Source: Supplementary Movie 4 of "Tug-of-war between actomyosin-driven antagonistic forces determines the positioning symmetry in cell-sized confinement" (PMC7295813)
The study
The authors enclose metaphase Xenopus egg extract in water-in-oil droplets bounded by a phospholipid monolayer, flattened between PDMS-coated glass slides. They study how actin and myosin networks behave in this confined space and how they affect the position of a nucleus-like body of gathered cytoplasmic material, called the cluster. Nocodazole is added to prevent microtubule assembly.

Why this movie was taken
It belongs to the description of the ring-shaped actomyosin waves in droplets, which were cut with a pulsed UV laser. Actin filaments are labelled with TMR-LifeAct and imaged by confocal microscopy at 20 °C. Display is in false colour, apparently from dark purple (low signal) to yellow and white (high). Two panels, apparently of the same droplet, are labelled "Before ablation" (left) and "After ablation" (right); each has a clock running from 0:00 to 3:20 (min:s). The yellow line at the start of the right panel probably marks the cut; the text does not explain it. Chamber height 60 µm; scale bars 100 µm.

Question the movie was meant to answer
How does the actin ring behave after a laser cut, compared with before it, and what does later wave activity look like?

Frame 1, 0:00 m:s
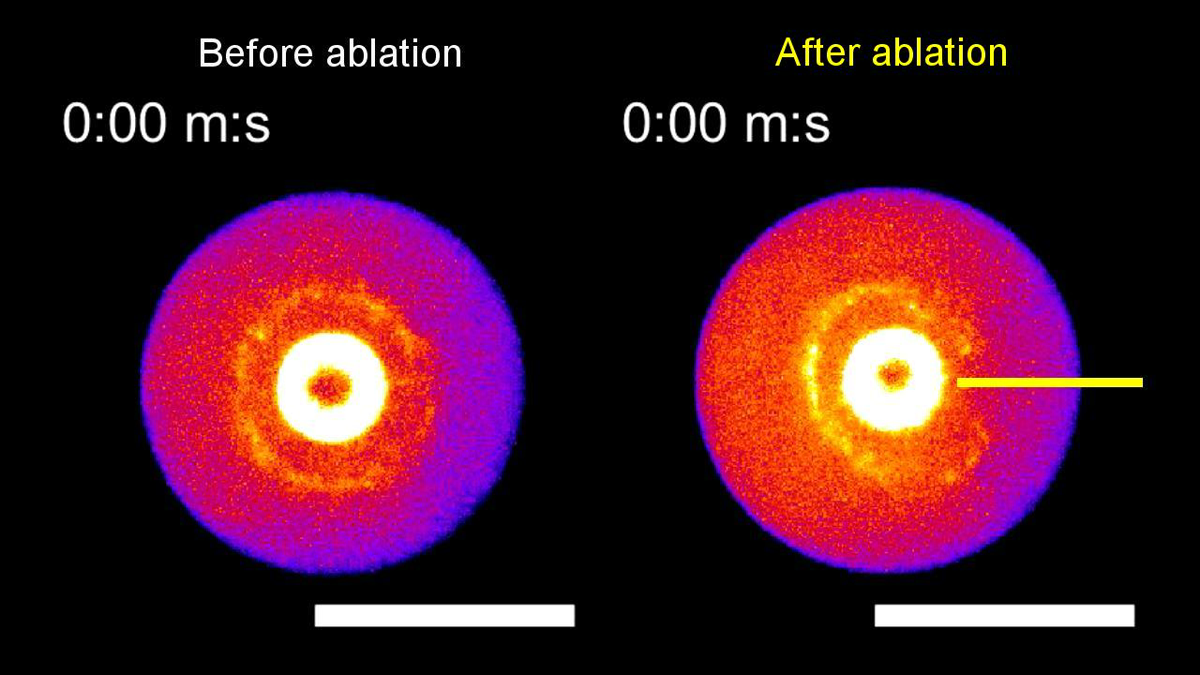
Without microtubules (nocodazole blocks their assembly), this droplet of metaphase egg cytoplasm organises itself with actin and myosin. Filaments polymerise through the cytoplasm, and myosin II motors, not labelled here, pull on them; in such extracts the network contracts inward, carrying trapped organelles and other material into a central cluster. Contraction comes in waves: actin condenses into a ring that shrinks toward the centre, while filament turnover supplies network for the next. A closed ring under tension should pull the cluster about equally from all sides, so cutting it tests whether it is a connected contractile structure and whether it helps keep the cluster centred.

Before ablation, the droplet, about 150 µm across, holds a roughly central cluster about 40 µm wide, with a saturated LifeAct shell around an actin-poorer core. A patchy actin ring about 75 µm across surrounds it, nearly complete but fainter on the side where the cut will be made, so actin was already uneven there. After ablation, the ring is open facing the cut line, with ends on either side, and its densest arc lies opposite. This gap fits severed filaments, though the earlier weakness may contribute. The cluster is still near the centre; one frame cannot show contraction or recoil.

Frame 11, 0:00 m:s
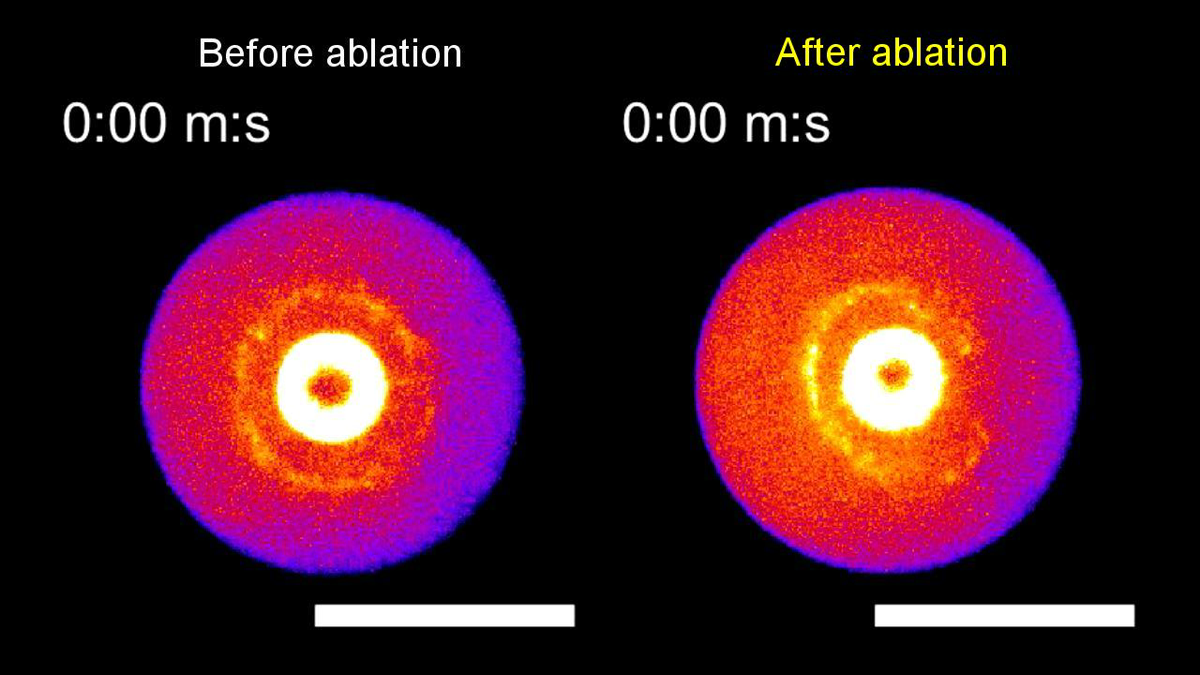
The actin network has not moved: the clock still reads 0:00 and both droplets are unchanged, so there is no contraction or recoil to interpret yet. With the cut marker gone, the cytoplasm beneath it can be seen, and no ring actin bridges the gap there. The ring's two ends lie roughly 35 µm apart, an opening of about 50° around the cluster, with only diffuse, low LifeAct signal between them. This strengthens the reading that the ring is truly open and not hidden under the line.

The cluster's actin shell and the droplet boundary are intact beside the cut, so the damage seems confined to the network between them. The dim outer cytoplasm on this side was already dim before ablation, so the cut alone cannot explain it. If myosin is still pulling through the remaining arc, the force on the cluster should now be unbalanced, probably biased away from the cut; later frames can test this.

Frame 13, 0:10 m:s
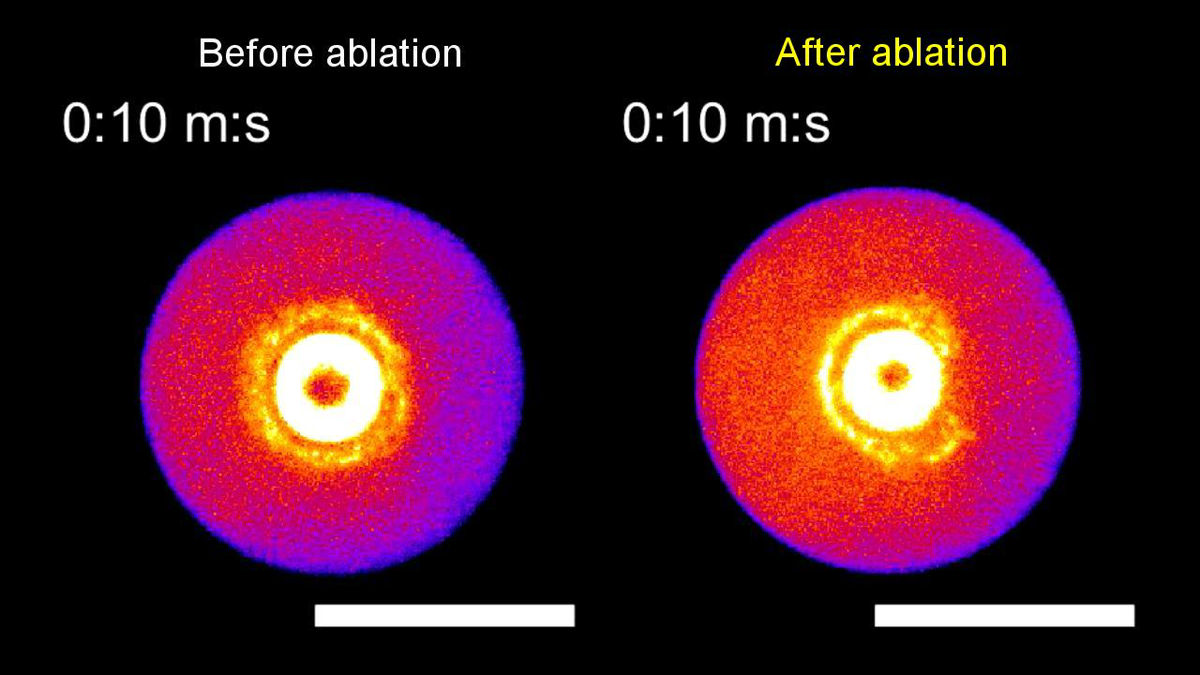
Both rings contract toward the cluster, so the cut ring keeps moving inward even though it is open. In 10 s the intact ring's radius falls by about 7–8 µm, near 0.7–0.8 µm/s, and the opened arc moves in roughly 5–8 µm. The LifeAct signal brightens and becomes clumpier as it goes, which fits myosin packing the same filaments into less space, though new polymerisation could add to it.

If shrinkage needed tension around a closed hoop, severing it should have stopped the contraction. It continues, which suggests that pulling is spread through the network. The free ends do not simply follow the radii, however: the gap stays about 35 µm wide while the arc shrinks, so its opening around the cluster widens from about 50° to 60°. Purely radial contraction would have narrowed it, so the arc probably also shortens along its own length, as a severed ring under tension would. Faster recoil before the first post-cut frame remains possible.

The intact ring has now filled in on its formerly faint side, so the persistent gap after ablation owes more to the cut than to the earlier weakness. The cut droplet's cluster has not visibly shifted, so the predicted imbalance has not yet moved it.

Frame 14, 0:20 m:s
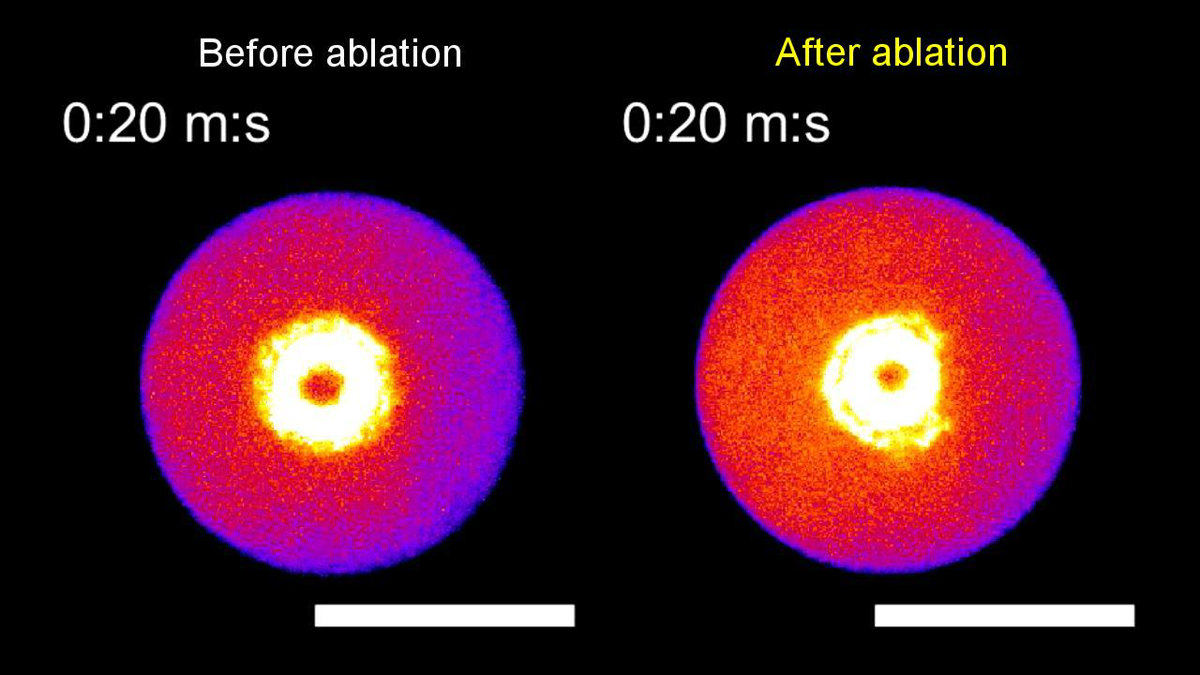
Both rings now run into the cluster and slow down. The intact ring's radius falls by only about 4 µm, half the previous step (about 0.4 µm/s), and its actin merges with the cluster's shell in a thicker, saturated collar. The slowing probably reflects compaction against the dense cluster, though a network contracting throughout its volume would also move more slowly nearer its centre.

The opened arc behaves similarly. Opposite the cut, where it was already close to the shell, it moves in about 2 µm; the parts farther out, including the free ends, move in roughly 3–8 µm. The gap narrows little, if at all, as the arc shrinks, so its opening widens further, to about 70°. Inward pulling spread through the network thus continues together with some shortening along the arc. Facing the cut, the shell receives no visible ring actin.

Farther out on the cut side, diffuse LifeAct signal has risen by nearly a tenth since 0:00, while the same region before ablation stayed flat. Probe or filaments may be spreading back in, or the missing sector may have left actin unswept. The cut droplet's cluster shifts by under 1 µm and the uncut one by about 2 µm, so no displacement can be attributed to the cut. No successor ring is visible yet.

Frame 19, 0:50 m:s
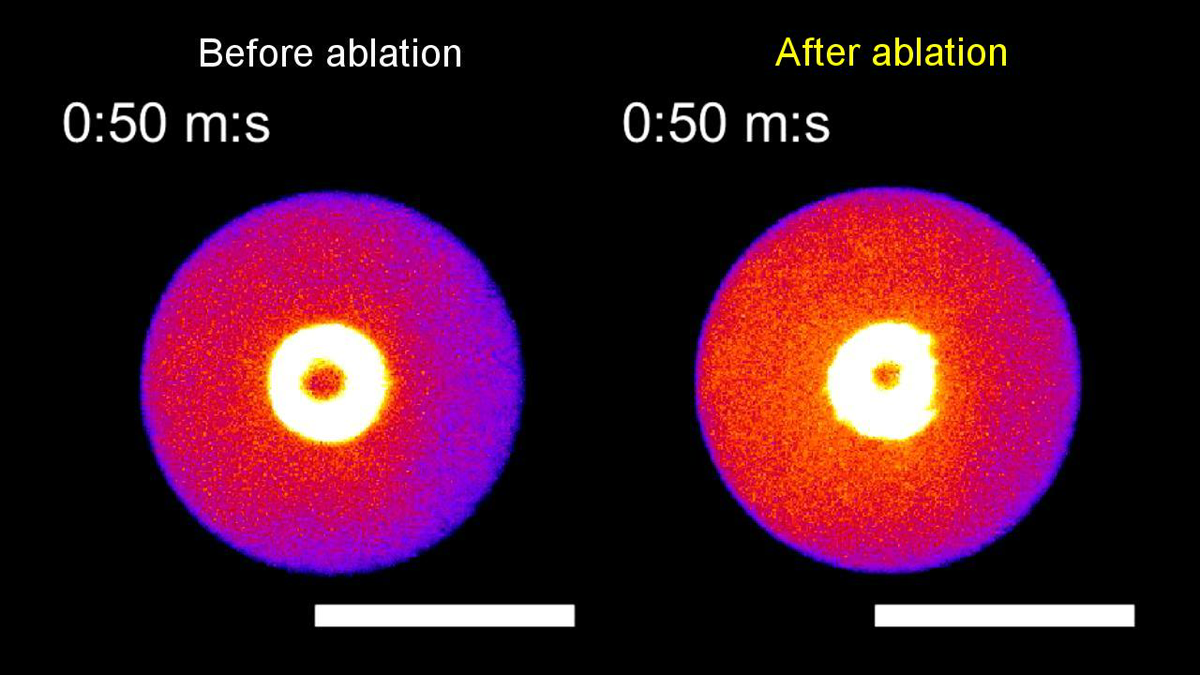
The contraction wave finishes by packing its actin onto the cluster. In the intact droplet the clumpy collar smooths into a round, saturated shell about 45–47 µm across. Its radius shrinks by about 2 µm in the first 10 s and about 0.5 µm in the last, so the deceleration fits material jamming against a dense core. Saturation hides any further rise in density.

The opened arc compacts on the same schedule, so this final stage does not need a closed ring either. Its free ends persist as two small bumps about 28 µm apart, bordering a flattened side facing the cut. The shell is thinner there than opposite, probably because that sector delivered no ring actin.

The cut droplet's core drifts about 2 µm away from the cut, the direction predicted for unbalanced pulling, while its shell as a whole hardly moves. The uncut core drifts a similar distance, mostly across that axis, after an earlier move away from the same side, so this is not evidence of decentring by the cut. No separate new ring has formed in either droplet.

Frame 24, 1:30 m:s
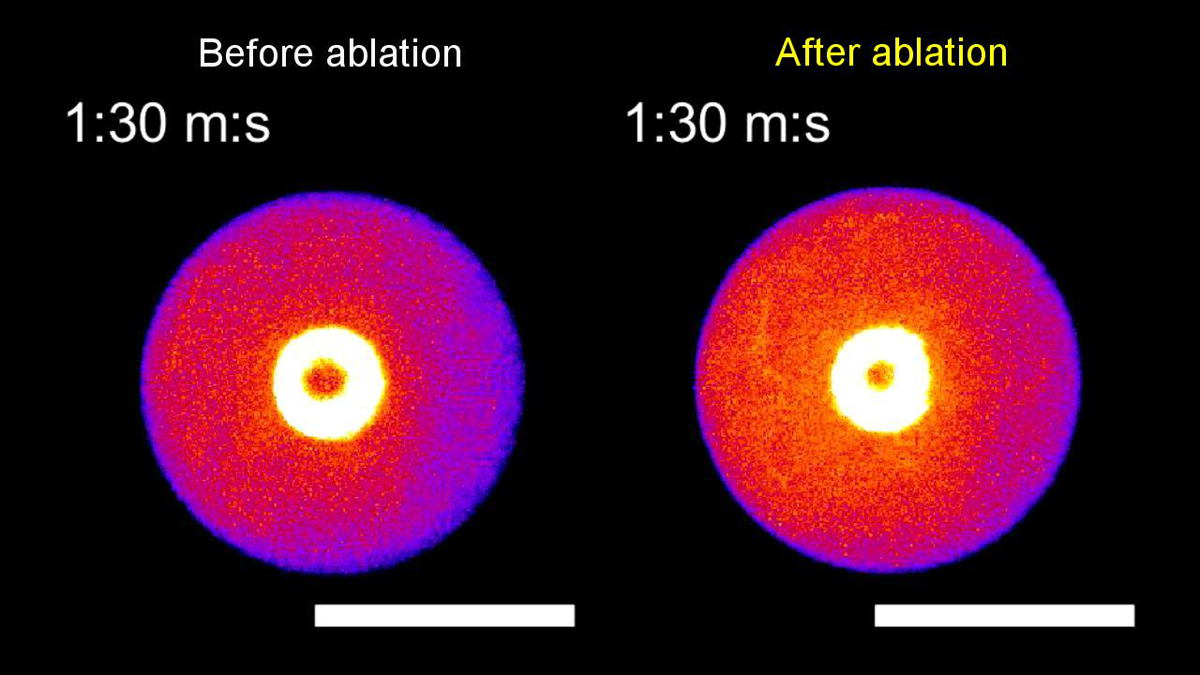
Both clusters keep compacting slowly while the cytoplasm prepares its next wave. Over 40 s the intact shell tightens from about 45 to 42 µm across, less than 0.1 µm/s, and filament disassembly at its edge could contribute as well as myosin squeezing.

In the cut droplet, the two bumps left by the free ends sink into the shell, which becomes nearly round. The diffuse LifeAct signal facing the cut does not rise further over this interval, so its earlier gain has levelled off. On the opposite side, a faint, broken arc appears by 1:30, about 45–50 µm from the cluster centre. The uncut droplet also starts a wave: a still fainter band, barely above background, lies close to the droplet boundary, about 60 µm from the centre, around much of the circumference. The next rings therefore seem to begin in the outer cytoplasm, as reported for such droplets, where waves start near the boundary (PMC13639344).

The cut droplet's core drifts gradually about 2.5 µm farther from the cut while the uncut core stays nearly still. This is compatible with unbalanced pulling, but the whole shell moves less, so uneven compaction could also explain it, and both cores end similarly off-centre.

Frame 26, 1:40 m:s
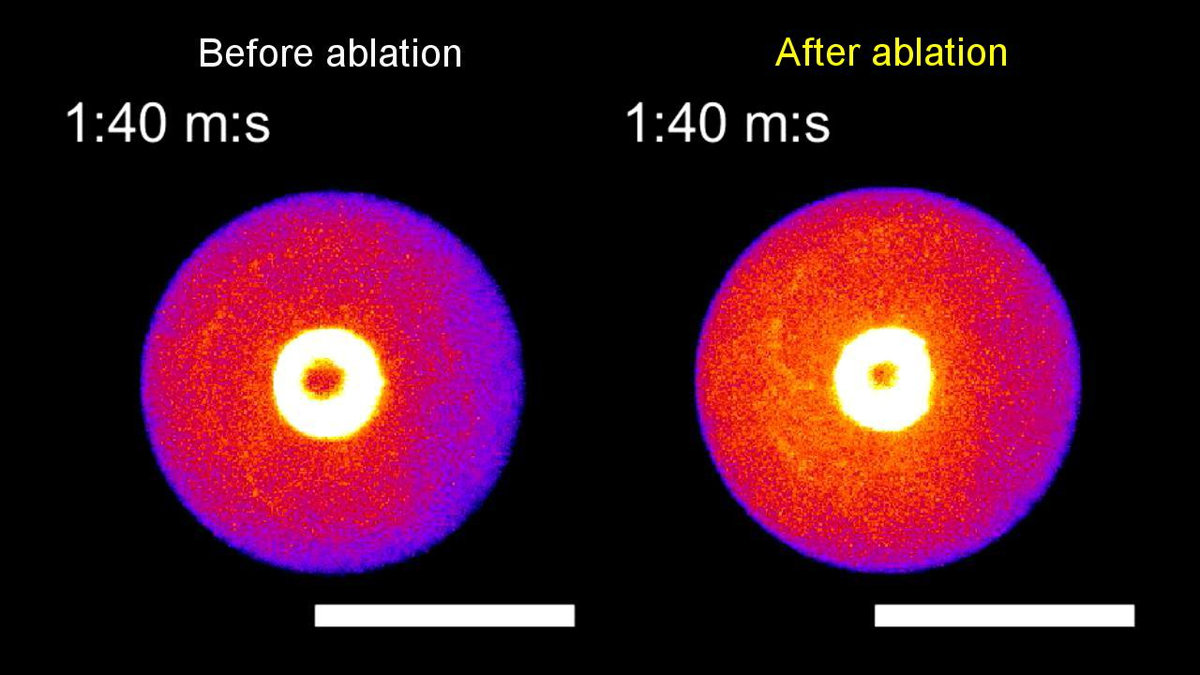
The cytoplasm carries its next contraction wave inward in both droplets. In the cut one, the faint arc opposite the cut becomes clearer and longer, though still broken, and moves from about 45–50 to 40–45 µm from the cluster centre. That is roughly 0.5–0.8 µm/s, comparable to the first wave, so this is a moving ring and not a static patch. Myosin is probably gathering newly polymerised filaments as it pulls them inward.

The uncut droplet's band also moves in, from about 60 to 52 µm from the droplet centre, and brightens enough for scattered fragments to stand out opposite the dim side. The faint band continues all the way round, including the dim side, where it is already closest to the cluster. It starts outside the cut droplet's arc, so it is earlier along its path and not necessarily slower. The cut droplet shows no matching band facing the cut. Because the uncut wave forms despite the same dim side, the cut probably contributes to this one-sidedness.

Both shells barely change. The cut droplet's cluster shifts about 1 µm back toward the cut, weakening the case for sustained unbalanced pulling.

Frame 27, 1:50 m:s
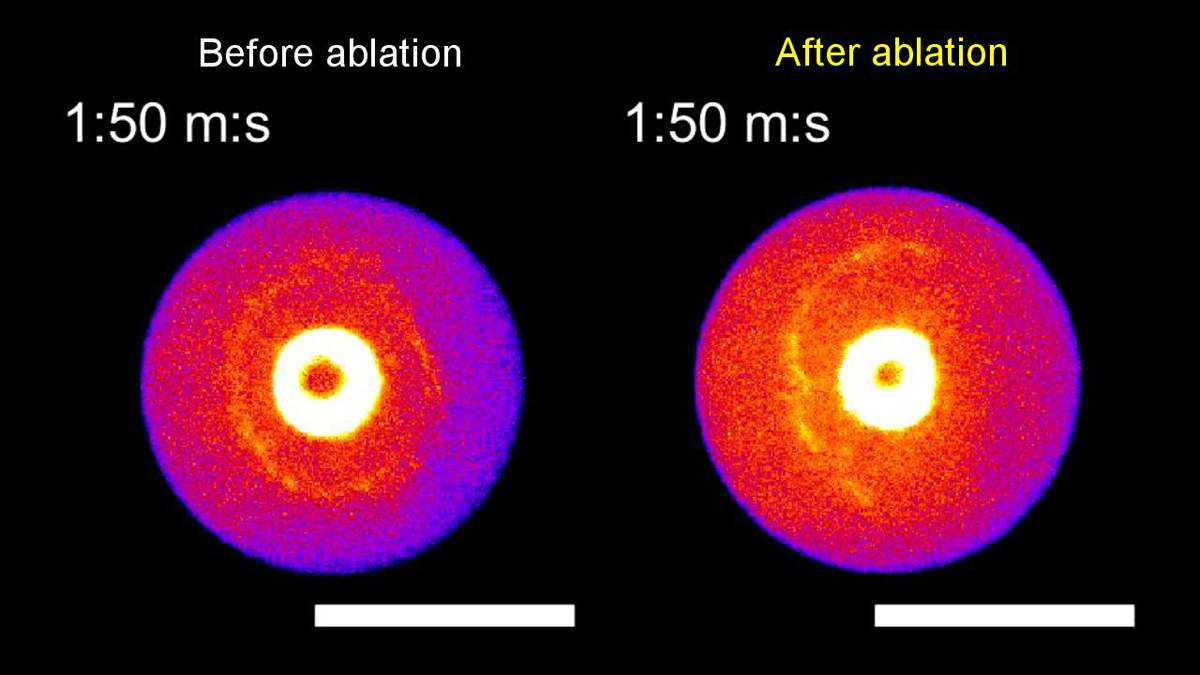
The second wave brightens into a ring that is nearly complete in the uncut droplet but still one-sided in the cut one. In the uncut droplet, the faint encircling band becomes a patchy ring 36–48 µm from the cluster centre, with a thin arc even on the dim side. Its mean radius falls from about 52 to 40 µm in 10 s, near 1.2 µm/s, so the ring does not appear all at once: it has travelled in from the outer cytoplasm, becoming visible as it gathers actin.

In the cut droplet, the arc sharpens and sweeps inward about 7 µm opposite the cut, but covers only about half the circumference, with none facing the cut. Diffuse LifeAct signal is present there, yet it does not condense. Lasting damage or delayed recovery may explain this.

The cut droplet's cluster moves roughly 2 µm farther toward the cut, away from the advancing arc, while the uncut one stays still. My earlier prediction of pulling away from the cut does not fit. Cytosol carried along by the network might push the cluster, but this is a guess: in a model of similar droplets, drag on a network attached to the central aggregate draws it toward the side with more network (PMC7173961), the opposite of what happens here.

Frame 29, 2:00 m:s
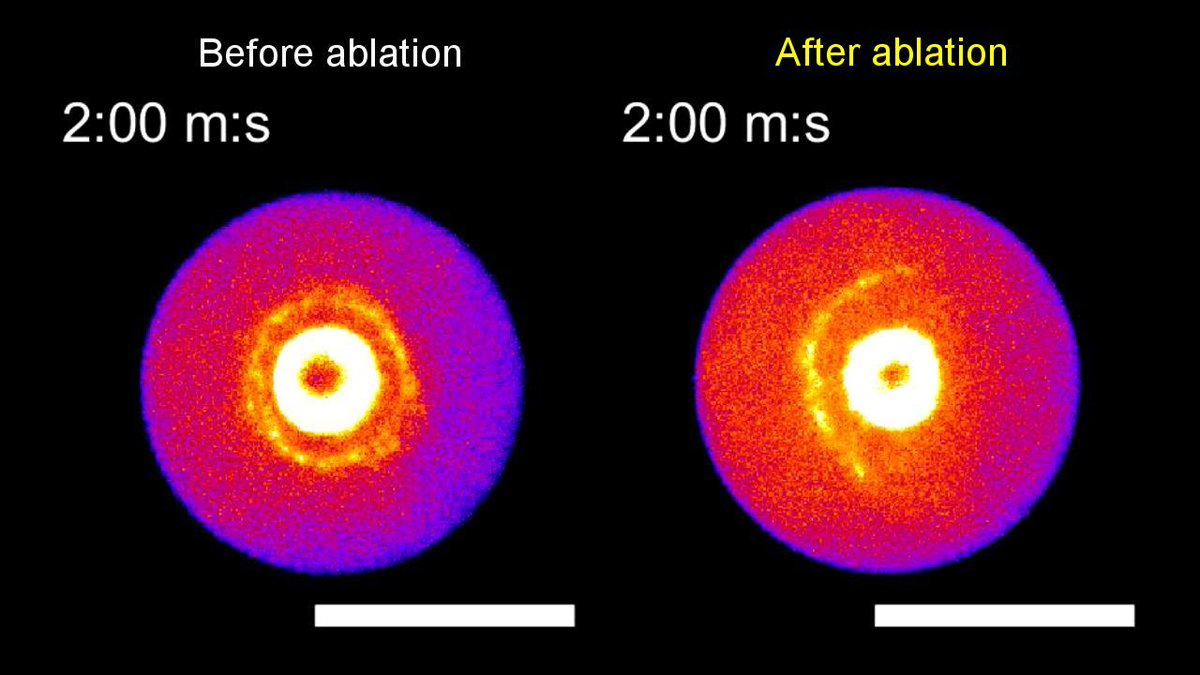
The second wave sweeps inward in both droplets, and the uncut ring evens out as it goes. It closes up almost completely and becomes rounder, moving in about 16 µm where it was farthest out but only about 8 µm where it was closest, ending 27–32 µm from the cluster centre. The lagging parts thus catch up. The ring's mean speed, about 0.9 µm/s, remains close to that of the two preceding steps, when it was much farther out, so speed does not simply fall in proportion to distance from the cluster. LifeAct signal brightens in the ring while the cytoplasm outside it dims, so the wave is probably gathering filaments faster than turnover replaces them.

The cut droplet's arc also brightens and advances, by about 6 µm opposite the cut and 8–10 µm near its ends, yet still covers only half the circumference. An arc that formed open thus contracts without a closed hoop, and actin facing the cut has not joined it.

The cut droplet's cluster shifts about 2 µm farther toward the cut while the uncut one hardly moves, consistent with a push from the one-sided wave.

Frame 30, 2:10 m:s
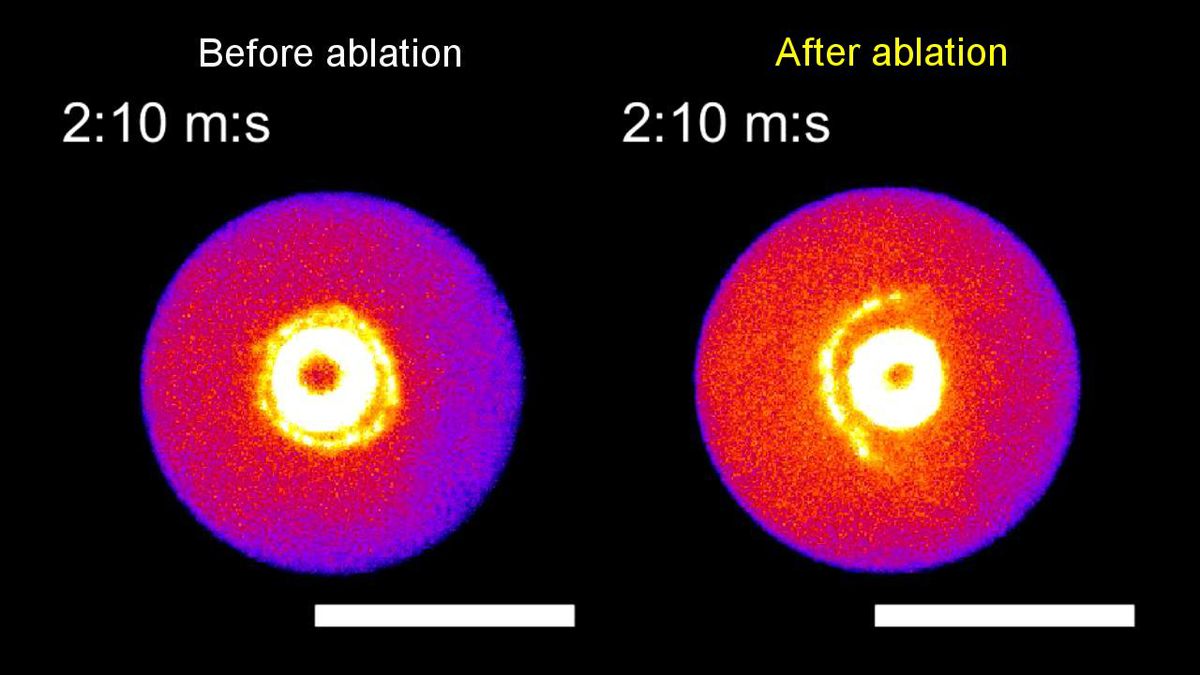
The second wave reaches the collar stage in the uncut droplet, while the cut droplet's half-ring keeps contracting on its own. The uncut ring moves in only about 4–6 µm, slower than in the previous step, and its bright clumps press against the shell on most sides, leaving a narrow gap in places. It repeats the first wave's slowing, so contraction and compaction form a recurring cycle.

The cut droplet's arc brightens and moves in about 7 µm opposite the cut and 7–11 µm at its ends, without the ends recoiling. Only faint, diffuse signal extends past them, and the sector facing the cut still has no ring.

The cut droplet's cluster moves about 2 µm farther toward the cut, off the droplet centre, while the uncut one shifts at most 1 µm the other way. Because the arc has not yet touched the shell, any push must pass through the network or fluid between them; weaker pulling on the arc's side cannot be excluded.

